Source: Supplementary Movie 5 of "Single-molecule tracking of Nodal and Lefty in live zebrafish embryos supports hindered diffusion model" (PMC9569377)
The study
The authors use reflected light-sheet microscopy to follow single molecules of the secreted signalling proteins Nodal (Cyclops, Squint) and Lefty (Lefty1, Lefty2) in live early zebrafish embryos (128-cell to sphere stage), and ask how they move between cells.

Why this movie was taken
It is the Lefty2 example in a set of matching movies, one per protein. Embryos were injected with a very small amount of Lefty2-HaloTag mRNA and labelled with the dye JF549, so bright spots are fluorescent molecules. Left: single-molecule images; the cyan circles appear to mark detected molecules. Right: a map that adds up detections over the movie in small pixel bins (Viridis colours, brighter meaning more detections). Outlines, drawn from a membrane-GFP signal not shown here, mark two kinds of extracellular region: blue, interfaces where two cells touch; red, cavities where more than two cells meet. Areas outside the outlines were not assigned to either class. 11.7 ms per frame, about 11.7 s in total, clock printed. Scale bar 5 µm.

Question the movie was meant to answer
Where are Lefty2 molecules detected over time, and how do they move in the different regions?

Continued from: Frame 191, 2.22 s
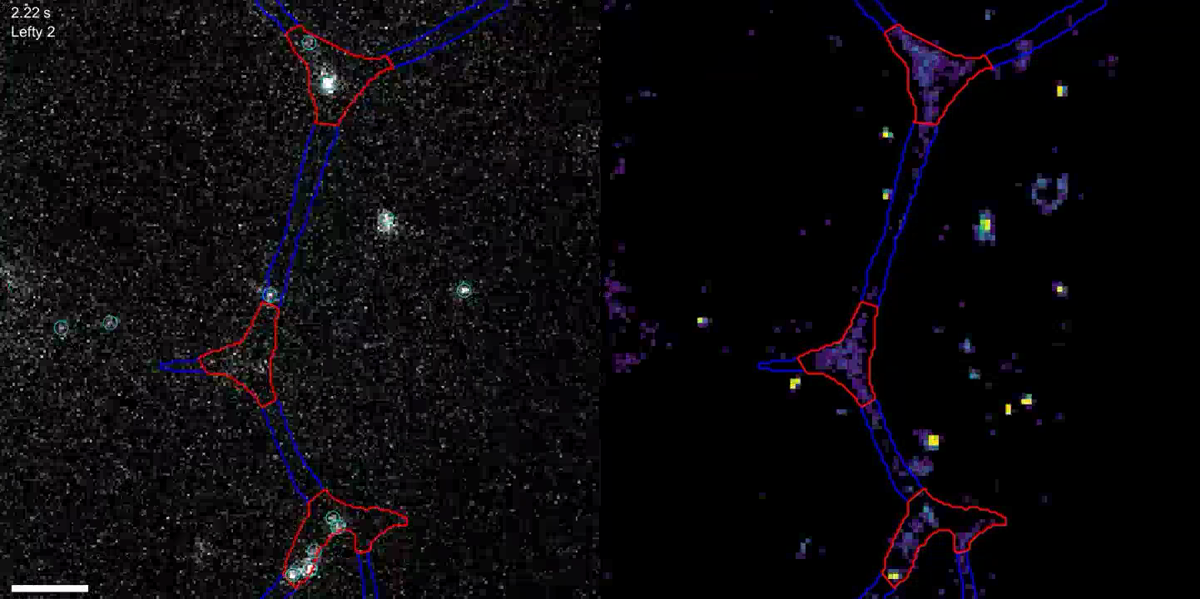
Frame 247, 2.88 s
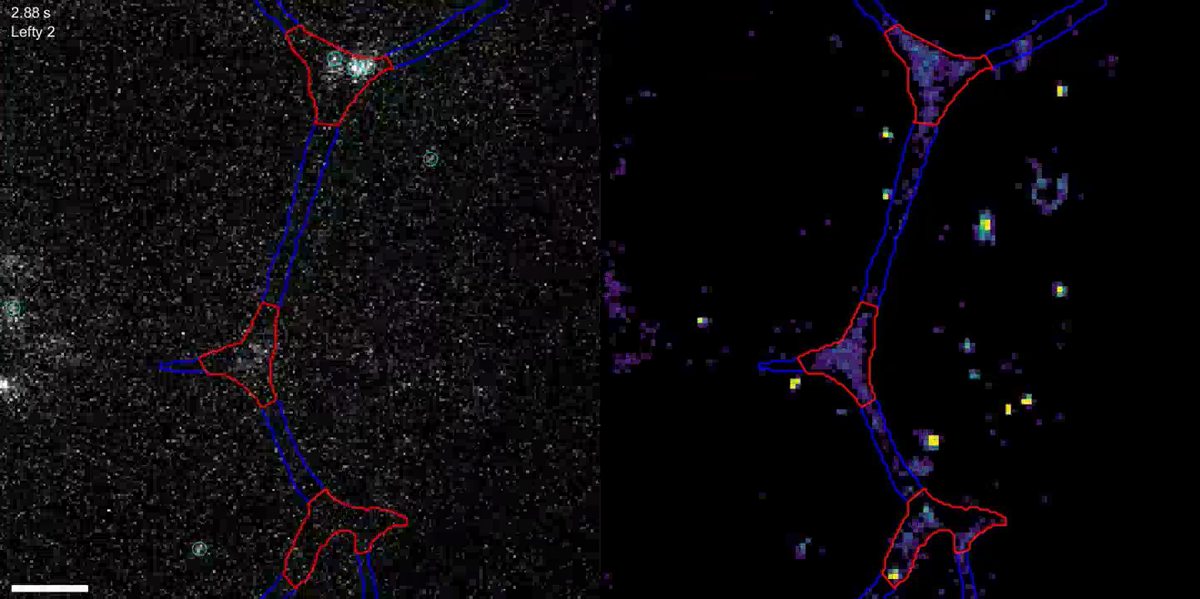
Lefty2 continues to sweep through the cavities while the stationary pool outside them has nearly emptied, and it now makes its longest well-detected stay inside the long interface. From 2.25 to 2.32 s a bright signal sits about 4-5 µm from the upper mouth, moving roughly 0.6 µm between views 23 ms apart and staying within about 0.7 µm. Free diffusion in open fluid would carry it several times farther, so it is probably slowed between the facing membranes. It is gone by 2.34 s. In the lower interface, Lefty2 is seen 2 µm inside at 2.50 s and successively nearer the middle cavity by 2.57 s, as if leaving. It also appears briefly in the side interface at 2.34 s and in the one leaving the upper cavity's right corner around 2.36-2.43 s.

The upper cavity is almost dark at 2.34 s, then holds a bright signal at its upper-left corner by 2.76 s and two broad signals near its right-hand mouth at 2.88 s. The middle cavity fills and fades repeatedly, as fast, free molecules would.

The molecule at the lower cavity's far end is lost by 2.43 s, ending a dwell of roughly 0.85 s. Over the right-hand cell, the flickering broad signal disappears in one step by 2.34 s, without having dimmed beforehand. A single out-of-focus molecule would do this, rather than a vesicle holding many. Bleaching probably contributes to the emptying: bound molecules are not quickly replaced, whereas diffusion can resupply cavities from outside the light sheet.

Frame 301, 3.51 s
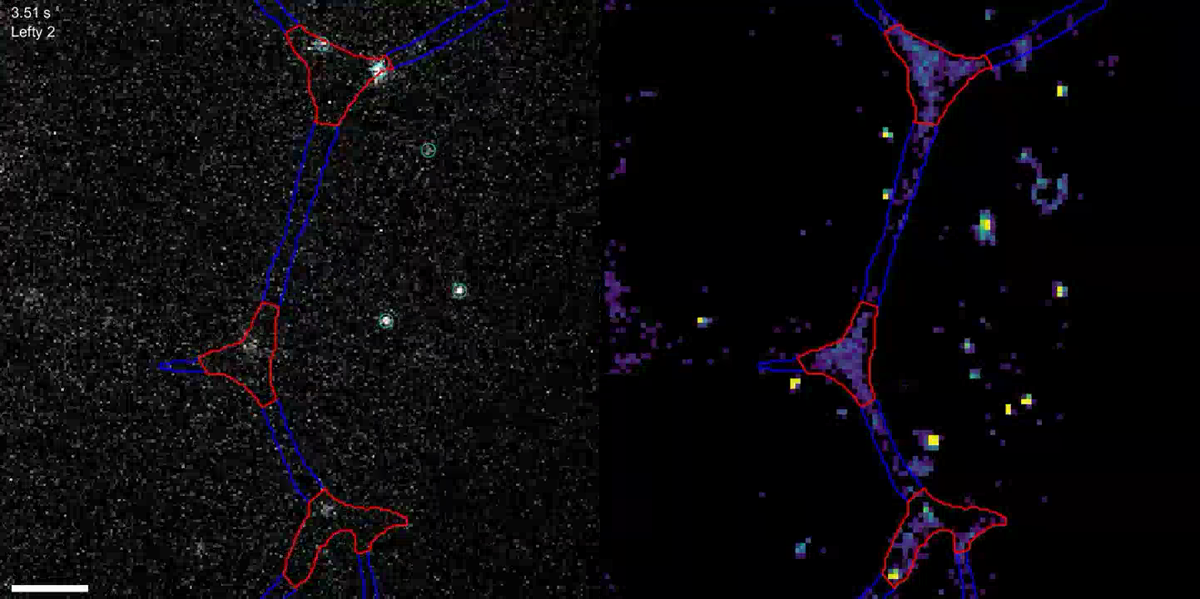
The bound Lefty2 pool over the right-hand cell is not exhausted. A molecule occupies the much-visited far-right site, with gaps, from 2.95 to 3.35 s and again at 3.51 s. Repeated return to one spot suggests a blinking dye on a long-held Lefty2, or new molecules binding the same site, so my earlier "nearly emptied" partly counted dark molecules. Another, nearer the middle cavity, holds still from about 3.4 s.

Higher over that cell, a molecule creeps only about 0.6 µm in 0.6 s. The map's loop now extends into a hook, which begins within about 1 µm of where the stepping molecule was last seen before a long dark interval. It is therefore probably the same molecule, still wandering slowly, perhaps on membrane; an open trail like this is less like circling one vesicle.

Lefty2 nearly disappears from the cavities between 3.00 and 3.18 s, then returns to all three by 3.42 s, as expected when a few free molecules cross the focal plane. A bright signal at the upper cavity's right mouth and a dimmer one in the lower cavity stay close to their places from 3.42 to 3.51 s, perhaps slowed near a membrane. The long interface is not visited in this interval; the lower one shows a single brief detection at 3.37 s.

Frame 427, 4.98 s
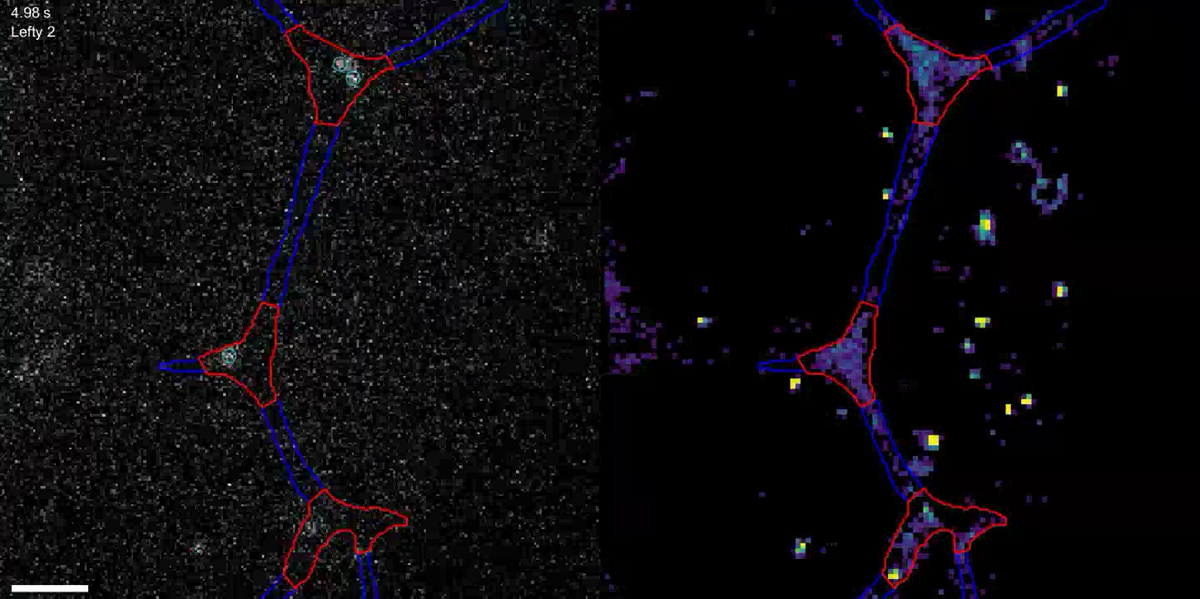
Lefty2's accumulated visits now make the upper cavity stand out on the map as a broad, moderately bright patch rather than isolated hot bins. This is what many brief passages through fluid should leave. The cavities hold bright signals at 3.74 and 4.00 s, look empty at 4.26 and 4.49 s, then regain Lefty2 in the middle one by 4.73 s and the upper one by 4.98 s.

Interface visits continue, mostly for a few hundredths of a second. Lefty2 appears about 3 µm inside the long interface at 4.00 s and about 2 µm inside at 4.94-4.96 s. In the upper-right interface it is seen in every sampled view from 4.42 to 4.54 s, roughly 0.1 s, longer than a free molecule should stay in view. In the lower interface it lies about 2.5 µm inside at 4.45 s and nearer the middle cavity at 4.47 and 4.54 s, possibly one molecule leaving.

Over the right-hand cell, the held molecule stays within about a micrometre until 4.52 s, reappears briefly in place and is lost by the end, probably bound to something slightly mobile before bleaching or release. The creeping molecule moves nearly 1 µm farther by 4.00 s, extending its hook and again favouring slow wandering. Over the left-hand cell, Lefty2 repeatedly returns to one site, consistent with blinking or rebinding.

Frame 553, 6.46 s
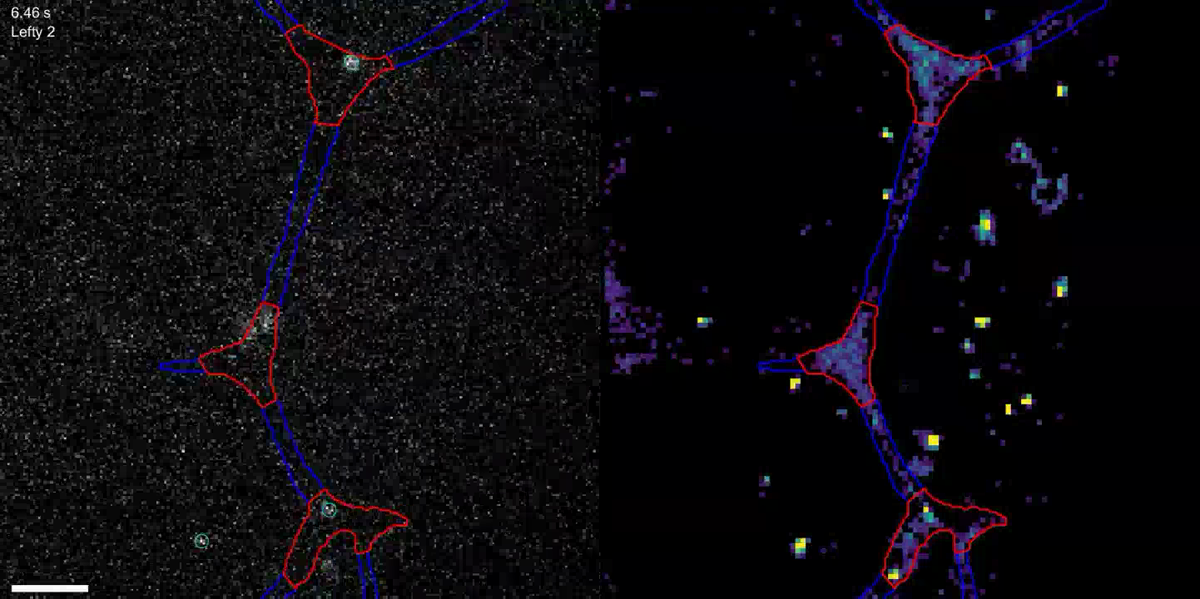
Free Lefty2 keeps resupplying the cavities and reaching a short way into the interfaces, while long-held molecules over the right-hand cell are now few. The upper cavity looks empty at 5.48 s, then shows haze at 6.22 s and one bright molecule at 6.46 s. In the middle one, blurred signal appears near the lower mouth, across the centre and finally beside the long interface's mouth, as fast diffusion would produce.

Most of these interface visits last a single view. Lefty2 is about 1.2 µm inside the long interface at 5.29 and 5.34 s, and just inside the lower interface at one mouth or the other at 5.01, 5.36, 5.45 and 6.13 s. A faint, blurred signal lies in the upper part of the lower interface at 5.69 s and midway along it at 5.71 s, as a fast molecule moving inward would.

Near the top of the lower cavity, Lefty2 is seen at 5.4 s and again at 6.22 and 6.46 s. It shifts by up to about a micrometre between views, so it is probably slowed or held in that corner rather than firmly bound, if it is one molecule at all. The low site over the left-hand cell is occupied again from 6.13 s, shifting by under half a micrometre, as a bound molecule should.

At the far left edge, recurring haze and scattered dim map bins resemble cavity traffic. Some Lefty2 I placed over cells may therefore be in an unoutlined extracellular space.

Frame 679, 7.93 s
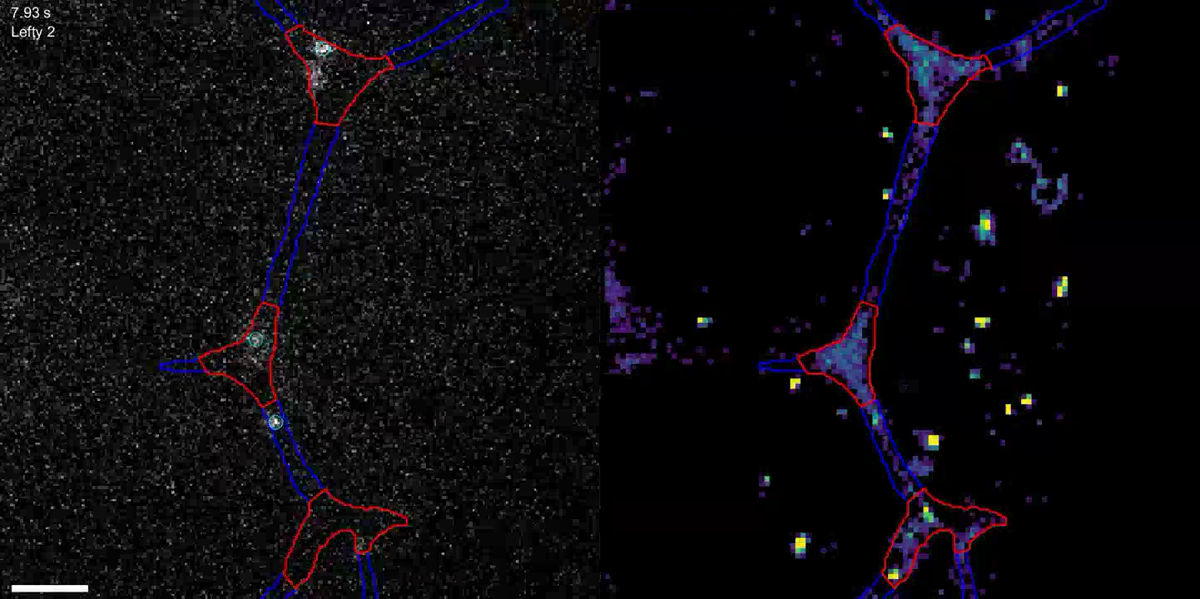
Lefty2 again enters cell-cell interfaces, and here one entry can be followed. From 6.55 to 6.67 s a signal passes from the middle cavity's lower mouth to about 2.5 µm down the lower interface, and is gone by 6.69 s. Over the same time another molecule shows in the long interface, about 3 µm inside, moving little between 6.62 and 6.65 s.

A slower episode follows in the lower interface. From 7.70 s a molecule holds just inside the same mouth, flickering at first, and is still there, sharp, at 7.93 s. It shifts only about 0.2 µm between views and brightens the map bin there. That is close to the jitter of bound molecules elsewhere, so Lefty2 is probably bound to one of the facing membranes or the matrix between them. That cavity meanwhile keeps exchanging molecules, looking empty at 7.21 s and holding Lefty2 again by 7.93 s.

Near the lower cavity's top, Lefty2 returns around 7.05 and 7.2 s and the map brightens, but its position still shifts by up to about half a micrometre, so a corner where molecules are slowed remains as likely as a binding site.

Over the right-hand cell, the far-right site is occupied from 6.69 to 7.02 s and again at 7.44 s, fitting blinking or rebinding. The low site over the left-hand cell stays occupied until 7.35 s, ending a nearly unbroken dwell of about 1.2 s through unbinding, bleaching or a dark dye.

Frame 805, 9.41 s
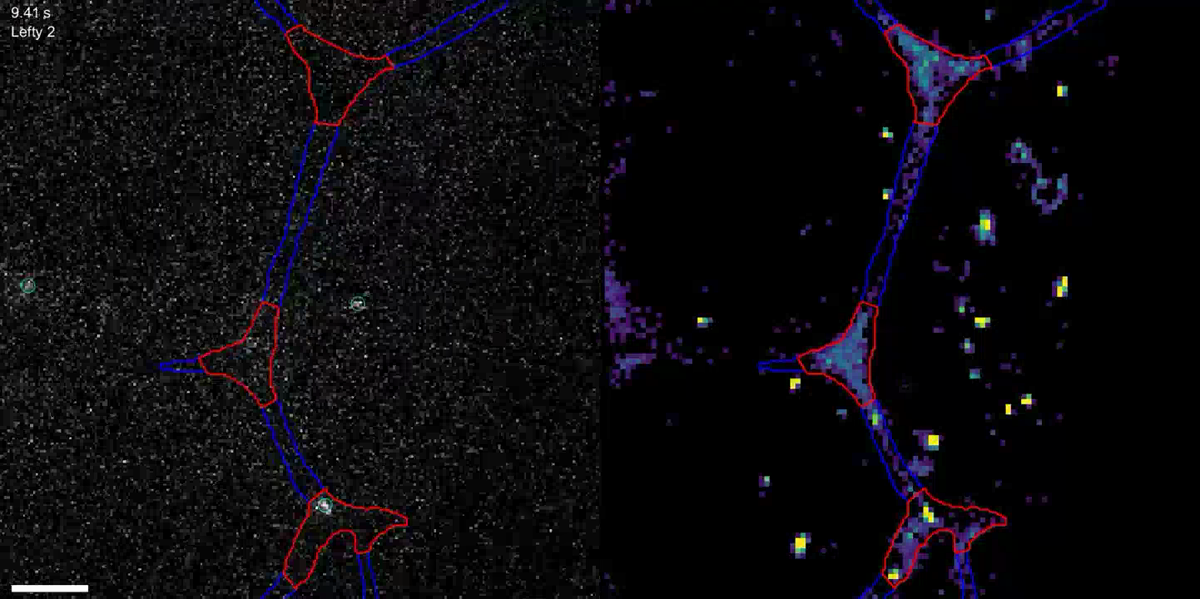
Lefty2 has begun a new slow episode over the right-hand cell while free molecules keep resupplying the cavities. From 8.66 to 9.41 s, a molecule there stays within about 1 µm, shifting slightly each time and adding map bins. That fits attachment to something mobile, such as membrane or a vesicle, better than free diffusion.

The molecule held just inside the lower interface lasts until 8.05 s, a stay of about 0.35 s in which it drifted less than a micrometre. That is the best sign so far that Lefty2 can bind between touching cells. Later interface visits are single views: near the lower end of the long interface at 8.31 s, midway down its upper half at 9.20 s, and at the lower interface's bottom mouth at 9.01 s.

The cavities look nearly empty at 8.19 s. Lefty2 then returns to the upper one at 8.66 and 9.17 s, and several bright signals fill both arms of the lower cavity at 9.17 s. Near that cavity's top it is then detected almost continuously from 9.24 to 9.41 s. Its position jumps about half a micrometre between views, several times more than a firmly held molecule, and sometimes two detections coincide. Molecules slowed or crowded in this narrow corner therefore explain the bright bins better than one fixed binding site.

At the far left, haze and distinct molecules recur between 8.19 and 9.41 s, again suggesting an unoutlined extracellular space.

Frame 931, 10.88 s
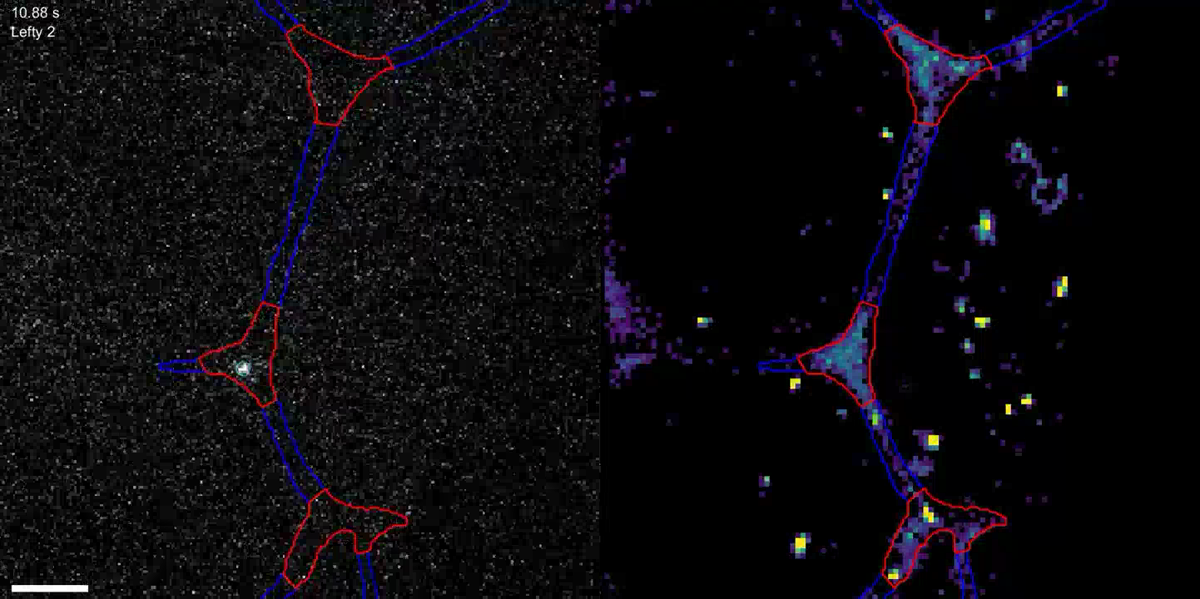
Free Lefty2 continues to supply the cavities and to dip into the interfaces, while the slow molecule over the right-hand cell is lost after 9.59 s and no persistent one replaces it. In the middle cavity, Lefty2 appears as a broad signal at the lower mouth at 9.90 s, an elongated one near the upper mouth at 10.16 s and a dimmer one toward the centre at 10.39 s. It is absent at 10.62 s, then a compact spot by 10.88 s, perhaps a molecule caught while briefly slowed.

Lefty2 is last seen near the lower cavity's top at 9.41 s and is detected just inside the adjoining interface at 9.48 s, so it may have moved in. A bright molecule then stays about 2-2.5 µm inside that interface from 9.85 to 9.90 s. Others show briefly at its opposite mouth at 9.73-9.76 s, just inside the long interface at 10.51 s and at its lower mouth at 10.69 and 10.79 s. In the upper-right interface Lefty2 is seen at 10.41-10.44 s. Entry is thus frequent, but most stays are short.

Per map bin, both interfaces remain mostly dimmer than the upper and middle cavities, the long one clearly and the lower one less so. This suggests Lefty2 is seen less often between touching cells, although the gap may fill only part of each outline. Isolated hot bins still record long dwells, not abundance.

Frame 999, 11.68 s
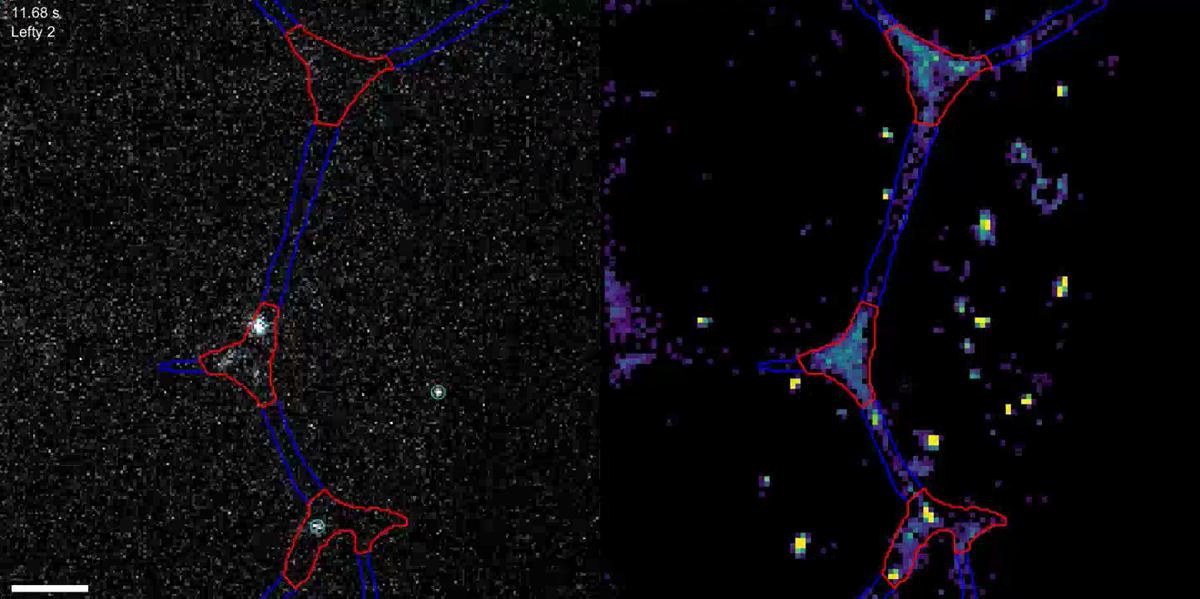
Lefty2 ends the movie as it began, mostly passing quickly through the fluid-filled cavities. In the middle cavity, the compact spot at 10.88 s is gone by 11.00 s, so any slowing was brief. Lefty2 then appears in the upper arm, near the centre, at the side interface's mouth and, at 11.68 s, brightly in the upper arm again with haze beside it. Free molecules crossing focus explain this better than binding.

Over the right-hand cell, a molecule shifts only about 1 µm between 11.56 and 11.68 s, too little for free diffusion in open fluid, so it is probably membrane-associated or inside the cell. Haze and spots recur at the far left, again suggesting unoutlined extracellular space.

Lefty2 still reaches the interfaces. A sharp molecule lies about half a micrometre inside the long interface's lower mouth at 11.33 s, and a faint blur moves from the lower interface's upper mouth toward its middle between 11.58 and 11.61 s, too diffuse to be marked as a detection. The final map is almost unchanged: broad, moderate coverage of the upper and middle cavities, sparser interfaces and isolated long-dwell bins. Together these suggest mostly mobile Lefty2 with a smaller bound fraction, suited to long-range spread, though fast molecules are undercounted and binding fractions would need tracking.

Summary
In the early zebrafish blastoderm, secreted Lefty2 shares the space between cells: fluid-filled cavities joined by narrow cell-cell interfaces. Free molecules cross the fluid quickly, while others pause where something holds them, and that balance helps set the inhibitor's range.

From the start, Lefty2 in the cavities changed within tens of milliseconds, whereas several molecules outside them held still for hundreds, some for 1.7-2.0 s. By about 2.9 s nearly all of this initial stationary set was lost, through bleaching, unbinding or defocus, although some sites were reoccupied later. Detections outside the outlines fell roughly twentyfold from the first second to the last four, those in the cavities only two- to threefold, probably because free molecules kept arriving from outside the light sheet. Lefty2 entered the interfaces repeatedly, usually for one or a few views. The clearest visits were in the long interface at 1.64-1.75 and 2.25-2.32 s, and in the lower one at 6.55-6.67 s and, apparently bound, at 7.70-8.05 s. Inside a cavity, one molecule stayed put at the lower cavity's far end from 1.50 to about 2.34 s. By 11.68 s the upper and middle cavities were broadly covered on the map.

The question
The movie answers partly. Lefty2 is detected in cavities throughout, and per map bin more often in the upper and middle ones than in the interfaces, clearly so for the long one (11.68 s). Its rapid turnover in cavities (0.05-0.58 s) fits mostly fast diffusion, with a smaller bound fraction (1.50-2.34 s). In interfaces, some molecules are slowed, moving about 0.6 µm per 23 ms (2.25-2.32 s), and one held nearly still for 0.35 s (7.70-8.05 s), but others pass quickly (0.14-0.19 s). These stays are too few to give fractions. Map brightness mixes abundance with dwell time, and bright signals without circles (11.68 s) suggest blurred, fast molecules are undercounted. The companion Cyclops movie also ends with dim cavity coverage and isolated bright bins, so this pattern alone does not set Lefty2 apart. Diffusion coefficients and bound fractions need tracking across many embryos.

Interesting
First, detections in the long interface are concentrated in its upper half, where about twice as much of the area is marked as in the lower half. Lefty2 may enter mainly from the upper cavity and rarely cross, or the lower half may be tighter or tilted out of the light sheet. Confidence is high in the asymmetry, low about its cause; volumetric membrane imaging plus an inert HaloTag control would test this.

Second, Lefty2 is detected more often near the lower cavity's top than elsewhere in that cavity, yet there it jumps about half a micrometre between views (9.24-9.41 s), several times more than bound molecules do. A narrow corner or weak, brief contacts with a bordering membrane fit better than one fixed binding site. Confidence is moderate that molecules are slowed there, low about the cause. Membrane imaging in depth, and removing Oep or proteoglycans, would help separate shape from binding.

Third, over the right-hand cell, one slow molecule probably left both the loop and the hook on the map (0-4.1 s), about 4 µm from start to end. Lefty2 might be on membrane above or below the focal plane, or inside the cell before secretion or after uptake. Confidence is moderate in slow movement, low about location. Vesicle markers and a cell-impermeant Halo dye would distinguish these.

